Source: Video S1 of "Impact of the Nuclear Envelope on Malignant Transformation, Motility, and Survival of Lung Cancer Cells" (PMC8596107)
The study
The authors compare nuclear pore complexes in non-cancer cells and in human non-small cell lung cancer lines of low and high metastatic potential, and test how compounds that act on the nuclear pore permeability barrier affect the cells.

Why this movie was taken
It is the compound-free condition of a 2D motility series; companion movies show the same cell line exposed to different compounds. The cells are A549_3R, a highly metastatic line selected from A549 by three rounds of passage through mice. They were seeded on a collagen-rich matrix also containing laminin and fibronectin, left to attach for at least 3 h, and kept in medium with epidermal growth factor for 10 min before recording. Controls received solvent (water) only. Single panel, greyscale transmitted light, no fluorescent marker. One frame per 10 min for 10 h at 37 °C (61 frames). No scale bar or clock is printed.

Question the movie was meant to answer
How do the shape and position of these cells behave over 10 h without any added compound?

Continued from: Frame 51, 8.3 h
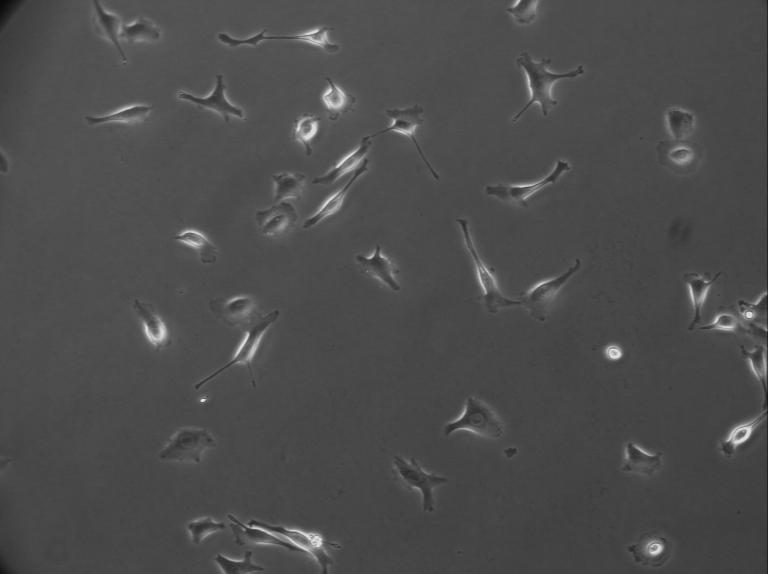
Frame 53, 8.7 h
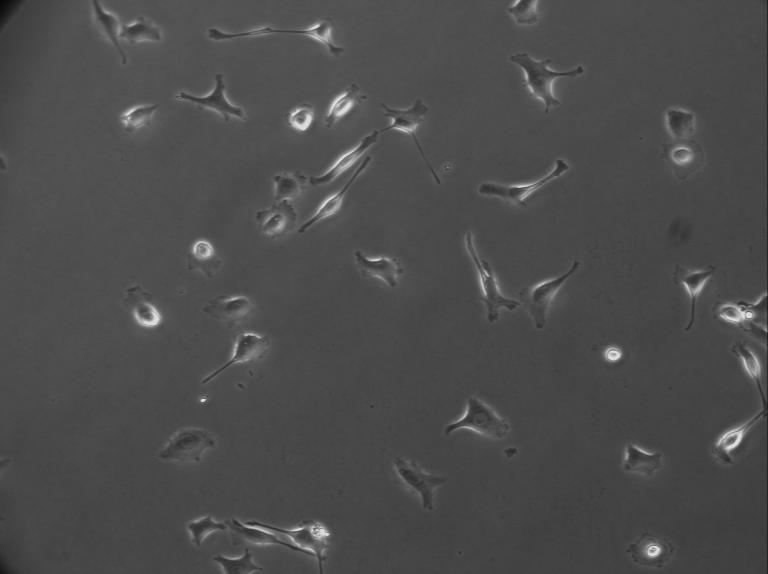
Single anchors keep failing while others hold, so rounding and re-spreading recur in neighbouring cells out of phase. The spindle above the chain, rounded at 8.3 h, had drawn in its remaining process by 8.5 h and stretched obliquely by 8.7 h, without dividing. The compact cell beside it lost its short lower process between 8.5 and 8.7 h. The cell left of the chain lost its left tip by 8.5 h and rounded behind a lower skirt, its third collapse. Residual myosin tension, with skirt adhesions surviving, probably explains both loss and recovery.

The parting pair separated again: its lower cell lost a side spike by 8.5 h, then its arm toward the partner, leaving a broad body on one long tail. The two right-of-centre cells that touched end to end also separated, as did a right-edge pair. By contrast, the long cell near the top spread further at its front while its rear swelling thinned and its foot kept hold of the matrix, so the cell grew longer instead of retracting. The many-pointed cell near the centre lost its upper spike by 8.5 h but stayed put.

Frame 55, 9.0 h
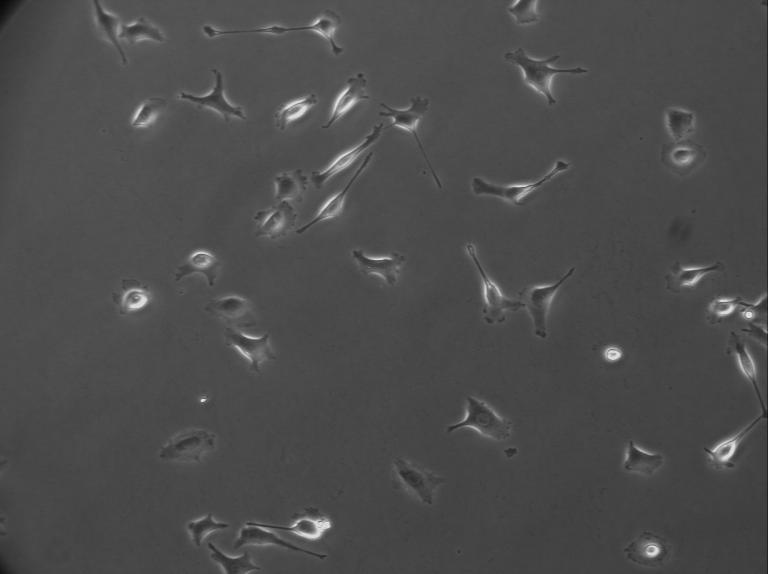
Tail release again reorganises cells, but this time two of them rebuild an axis without rounding up fully. In the parting pair, the lower cell's long tail was gone within 10 min, leaving a thickened, spiky body; by 9.0 h it had spread new corners, one toward its partner. The tailed cell near the right edge thinned its tail by 8.8 h, then lost it and became a spindle roughly perpendicular to it. Probably enough of the front stayed adherent for actin to build fresh protrusions as soon as rear tension dropped.

Earlier collapses are reversing: the compact cell above the chain re-spread into an oblique spindle without dividing, and the cell left of the chain is widening its skirt into two feet. The far-left cell's body shifted toward its skirt, which now spreads around it.

At the bottom, the clump-bearing cell contracted into a refractile ball, kept one process and came clear of its neighbour. The clump stays granular and distinct at the side of the rounded body, which fits attached material better than blebbing.

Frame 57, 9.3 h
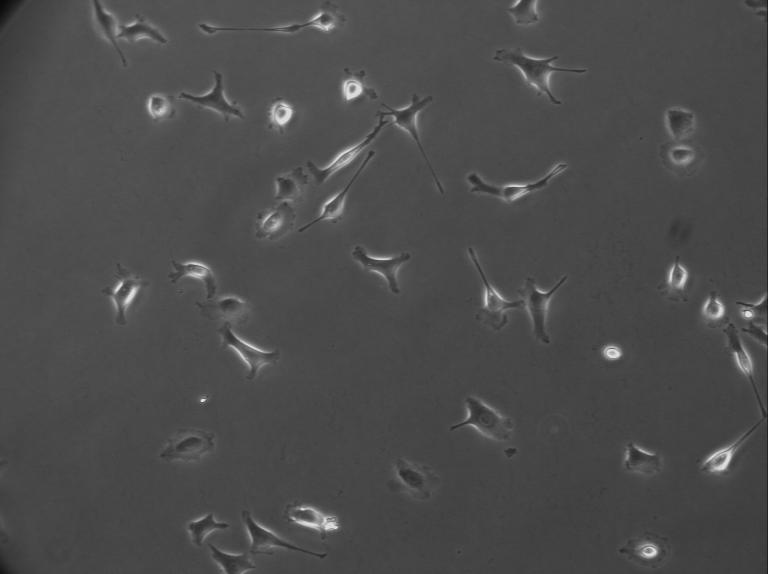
Two neighbouring spindles above the chain collapse almost together: both were still stretched at 9.2 h, and within 10 min each lost its elongated form and became a thick, refractile body with small remnants of skirt. They were not visibly touching, so mechanical unloading of one by the other is unlikely here; coincidence of two independent rear-tension failures is probably enough. A third cell to their left had rounded by 9.2 h and has not re-spread.

Elsewhere the cycle runs the other way. The far-left cell spread into a many-pointed spindle without dividing. The cell left of the chain settled its thick body between its two feet, forming an arch, as if both anchors held and shared the load. The parting pair's lower cell stretched toward its partner.

Near the bottom, the clump-bearing cell lost its last long process by 9.2 h, then elongated and flattened somewhat, with the clump riding at one end. The long cell near the top lost a side foot of its body, yet its thin rear strand still ends in an adherent foot.

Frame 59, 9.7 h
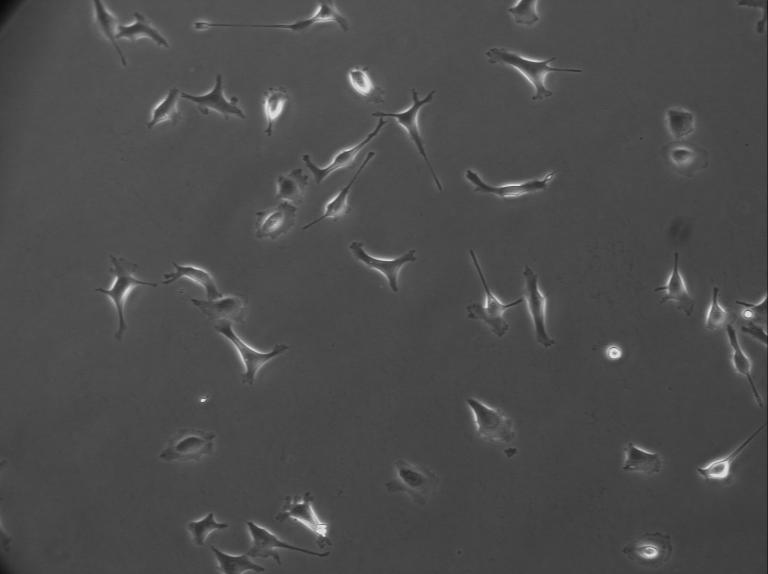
Re-spreading now outweighs collapse. Of the three rounded cells above the chain, the left one flattened into a short spindle by 9.5 h and now reaches its pointed neighbour. The middle one has put out a short lower process, and the right one is oval but still thick. None divided, again favouring contraction over mitosis, with probable actin-driven recovery at different rates.

Losing an arm need not cause rounding. Right of centre, one cell withdrew its oblique arm and became a narrow bar, while the flat cell below shortened its side process by 9.5 h and lost it by 9.7 h, staying spread. Probably their remaining adhesions carried the load.

The far-left cell drew out four arms, one almost touching the arched cell. Near the bottom, the clump-bearing cell fanned a lamella opposite its clump, so it is alive and still polarises. Two long tails at the right edge parted.

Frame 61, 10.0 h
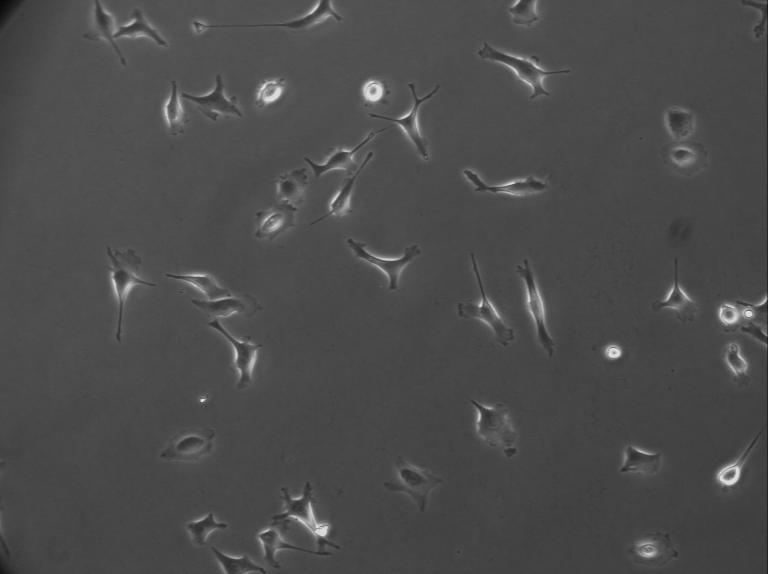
At the end of the 10 h the cells are still trading arms for new fronts. Right of centre, one cell withdrew the arm reaching its bar-shaped neighbour by 9.8 h, then spread two broad feet while its upper tail held. The far-left cell lost a side arm and widened its upper lamella, leaving a long tail opposite. Actin growth probably concentrates where adhesions survive.

Other cells collapsed. At the right edge, of the two whose tails had parted, one drew in both ends, while the other lost its front process and thickened on a tail that still holds; the cell above them pulled in its process and became a refractile ball. Above the chain, the middle cell lost its lower process by 9.8 h, so the recovery I inferred there failed, and the right cell became fully round. Contraction remains likely, but the recording ends before mitosis can be excluded.

Without compound, then, these cells keep remodelling, often with limited net travel. The small refractile cell in open matrix never spread, so it is probably non-viable.

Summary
A549_3R cells crawl by coupling adhesion, protrusion and contraction. From other work, actin growth builds the front, integrins transmit force to the matrix, and myosin helps release the rear. At 0.0 h most cells were compact discs, wedges or short spindles. By 4.2 h many had drawn out long arms and tails. A cycle then recurred out of phase: a front spread, the opposite anchor gave way, often within 10 min, and the body thickened at the surviving adhesions. Most rounded cells re-spread, many along new axes, within tens of minutes. Around the chain, four collapsed by 6.7 h and all were stretching again by 7.0 h. Other cells lost an arm without rounding. Contacts formed, broke and re-formed without one consistent outcome. Isolated cells ended about a quarter longer than they began. At 10.0 h spindle and multi-armed cells coexisted with newly rounded ones. I recognised no division.

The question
The movie answers this partly. Shape is clearly unstable without added compound: the frames at 0.0, 4.2, 6.7, 8.3 and 10.0 h show discs becoming spindles or multi-armed cells, with repeated rounding and recovery between. Position varies by cell. Seven spread cells that stayed separate from others could be followed almost throughout, and all ended within half a cell length of where they began, including the far-left one, whose wandering path was about three cell lengths. The cell left of the chain instead travelled three to four cell lengths between 4.2 and 10.0 h. Cells that cross neighbours are harder to follow, so the seven may under-represent movers. Speeds need a scale. One field cannot show how typical this is, and without a recording before EGF, the effect of EGF cannot be judged; A549 cells do migrate more with EGF in other work (PMC7994520). Compound effects need comparison with the companion movies.

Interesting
Collapse and recovery: sudden rounding usually reversed without division. It probably reflects myosin tension outlasting rear adhesions, leaving a foothold for re-spreading. I am confident of the cycle, less so of the cause. Imaging myosin and paxillin every few seconds, with mild ROCK or myosin inhibition, would test it.

A cell that fails to pull in its rear: the spindle near the top at 6.7 h became two swellings joined by a thin strand at 8.3 h, then a body with a long process ending in a small foot at 10.0 h. The frames between follow one continuous body. Persistent adhesion, or a fragment about to detach, could explain this. Nuclear and membrane markers would show what the swelling holds, and severing the strand by laser would test tension.

Movers and non-movers: some cells stayed almost fixed beside travelling ones, despite selection for metastasis. This could be stable heterogeneity or a temporary state. The difference is visible, but its cause is unknown. Longer tracking, cell-cycle reporters and re-testing isolated clones would distinguish these.

A cell with a passenger: near the bottom, a granular clump that probably floated in from outside the field attached to a cell's tip by 5.8 h and stayed on it to the end, while the cell kept extending and retracting arms. It may be debris or a dying cell. A death stain would tell.

